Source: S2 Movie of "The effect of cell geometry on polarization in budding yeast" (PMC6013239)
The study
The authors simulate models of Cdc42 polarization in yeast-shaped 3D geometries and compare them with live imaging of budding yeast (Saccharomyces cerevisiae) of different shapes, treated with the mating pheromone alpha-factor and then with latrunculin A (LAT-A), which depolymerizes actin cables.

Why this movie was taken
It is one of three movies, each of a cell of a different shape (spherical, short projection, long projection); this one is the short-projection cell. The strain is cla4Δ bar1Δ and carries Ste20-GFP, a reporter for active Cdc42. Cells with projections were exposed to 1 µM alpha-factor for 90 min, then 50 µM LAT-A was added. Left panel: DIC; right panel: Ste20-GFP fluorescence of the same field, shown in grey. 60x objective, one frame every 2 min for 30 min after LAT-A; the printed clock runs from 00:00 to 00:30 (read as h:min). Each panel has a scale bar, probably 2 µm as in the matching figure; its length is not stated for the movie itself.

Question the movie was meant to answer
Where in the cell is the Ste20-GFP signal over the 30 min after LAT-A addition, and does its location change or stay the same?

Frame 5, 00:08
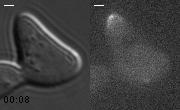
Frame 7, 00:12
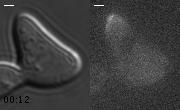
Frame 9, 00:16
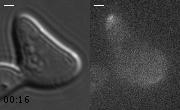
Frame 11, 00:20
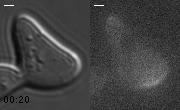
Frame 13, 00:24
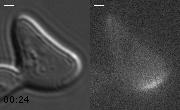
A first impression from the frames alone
Polarity is rebuilt at the opposite pole after a long lag, without visible sliding along the flanks. Ste20-GFP stays at the tip for about 14 min of LAT-A. It is present at both ends at 00:16, and by 00:20 it sits almost only at the rear. No signal is seen on the flanks between the two ends. A long lag followed by a fast switch looks like competition between two sites crossing a threshold, rather than gradual drift down the projection. That the signal relocates is the outcome the movie was made to test. The lag, the brief coexistence and the end-to-end jump are the less explained parts. The competition mechanism is inference, because neither actin nor Bem1/Cdc24 is imaged.

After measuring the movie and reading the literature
Yeast polarity cap reappears opposite without visible sliding
In one yeast cell treated with an actin-destroying drug, the polarity cap at the tip fades over about 20 minutes while a new cap grows from 14-16 minutes at the far end, and no cap is seen crossing between them in the one plane imaged.

What cannot be tested comes first. There is one relocating cell, one focal plane, no actin marker and no untreated control. The cause of the switch is therefore inference.

A mating yeast cell keeps active Cdc42 at its projection tip. In this cell after LAT-A, the rear signal is flat until 00:12, marginal at 00:14, secure at 00:16, and rises along a sigmoid centred near 20 min. The tip cap is still distinct at 00:18, so two caps coexist for 2-4 min. No cap is seen crossing the neck or left flank; at six tested spots a cap half as bright as the tip would have reached at least 3.6 SD. The right side next to the new cap does brighten briefly (+2.1 SD; p95 33 to 44.5, then 37), and the new cap settles about 0.7 um from where it began. A crossing out of plane, or within 2 min, remains possible.

The lag needs correcting. The tip cap keeps its place for 14 min but not its strength, losing 25-40% by 00:12 depending on the measure, with a plateau and a small rebound on the way. Some of this may be bleaching: a neighbouring cell dims about 30% over the movie. The fivefold final loss is not.

Does this favour competition? Partly. Tip weakening before a detectable rear rise, and uncorrelated step changes (a weak test), speak against a rear site draining the tip. So do the other two movies: in 2 of 2 the cap dips and regrows near its original place with no second cap visible. But in the main cell the summed signal of both ends falls only about 14% before rising, which also fits a direct hand-over. I put weakening plus new nucleation at about 50%, competition at about 30%. Focus or handling recovery could explain the dips in the other cells.

The paper reports that this cell re-polarizes elsewhere, as did 84% of 31 short-projection cells, but scores 0 and 30 min only. Its simulations show an intact cap drifting 2-3 um. Here a cap appears about 7 um away, on a scale inferred from Fig 7B. This one cell does not follow the simulated route; whether the others did is unknown.

The behaviour is known in kind: latrunculin-treated yeast clusters disassemble, reassemble and relocate (PMC4728132). What is left as new is the time course of such a switch from an established mating tip to the opposite pole, in one cell.

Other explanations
Competition crossing a threshold (about 30% as main driver; may act at 00:14-00:20). For: short coexistence, one winner, tip-rear correlation -0.88, nearly conserved summed signal. Against: tip weakens before a detectable rear rise; step changes correlate 0.004 (weak test at 2-min sampling); the other 2 of 2 cells dip without a visible rival. A rear competitor below detection or out of plane is not excluded.
Fast or out-of-plane sliding (about 10%). For: one plane, 2-min steps, transient right-side signal at 00:16-00:20. Against: two caps at once, growth in place, no neck bump.
Second projection site programmed by long pheromone exposure, independent of LAT-A (about 5%): untestable here.
Imaging cause of relocation (about 2%): opposite trends within one cell argue against it. For the S1/S3 dips, focus or mounting recovery is a live alternative (about 20%).

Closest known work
Nearest: PMC4728132 (opened in passages). It states that in latrunculin-treated yeast polarity clusters serially assemble and disassemble, sometimes relocating from one site to another, far more than in untreated cells (citing Wedlich-Soldner 2004, Howell 2012, Okada 2013, Wu 2013), and measures cluster coexistence (about 1.5 min control, about 7 min slow-exchange strains). Same: disappearance and reappearance elsewhere without actin, brief coexistence. Left as new: this happening between an established mating tip and the opposite pole, in one cla4 mutant cell, with its time course.
PMC6013239 (source, opened): same cell and relocation; endpoints only, drift model.
PMC5106388 (opened in passages): fission yeast LatA disperses active Cdc42 from tips more slowly than actin is lost, via Sty1; ectopic patches move toward the cell centre. Differs: species, moving patches.
PMC10569529 (opened in passages): mating yeast polarity sites assemble, disassemble and relocate; no tip-to-rear switch or LAT-A in passages seen.
PMC9027094 (opened in passages): review; nothing closer found.

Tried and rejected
Perimeter kymograph was diluted because the mask lay outside the membrane; replaced by drift-following regions, an axis profile and local spots with computed blob signals. The 00:08 rear speck (z 2.0) was rejected as a precursor. Saturation, repeated frames and drift were rejected as causes of relocation; bleaching only in part. The -0.88 correlation was rejected as proof of competition, since two opposing trends produce it. Searches for classic latrunculin and shmoo papers did not return them; they are cited only through PMC4728132.

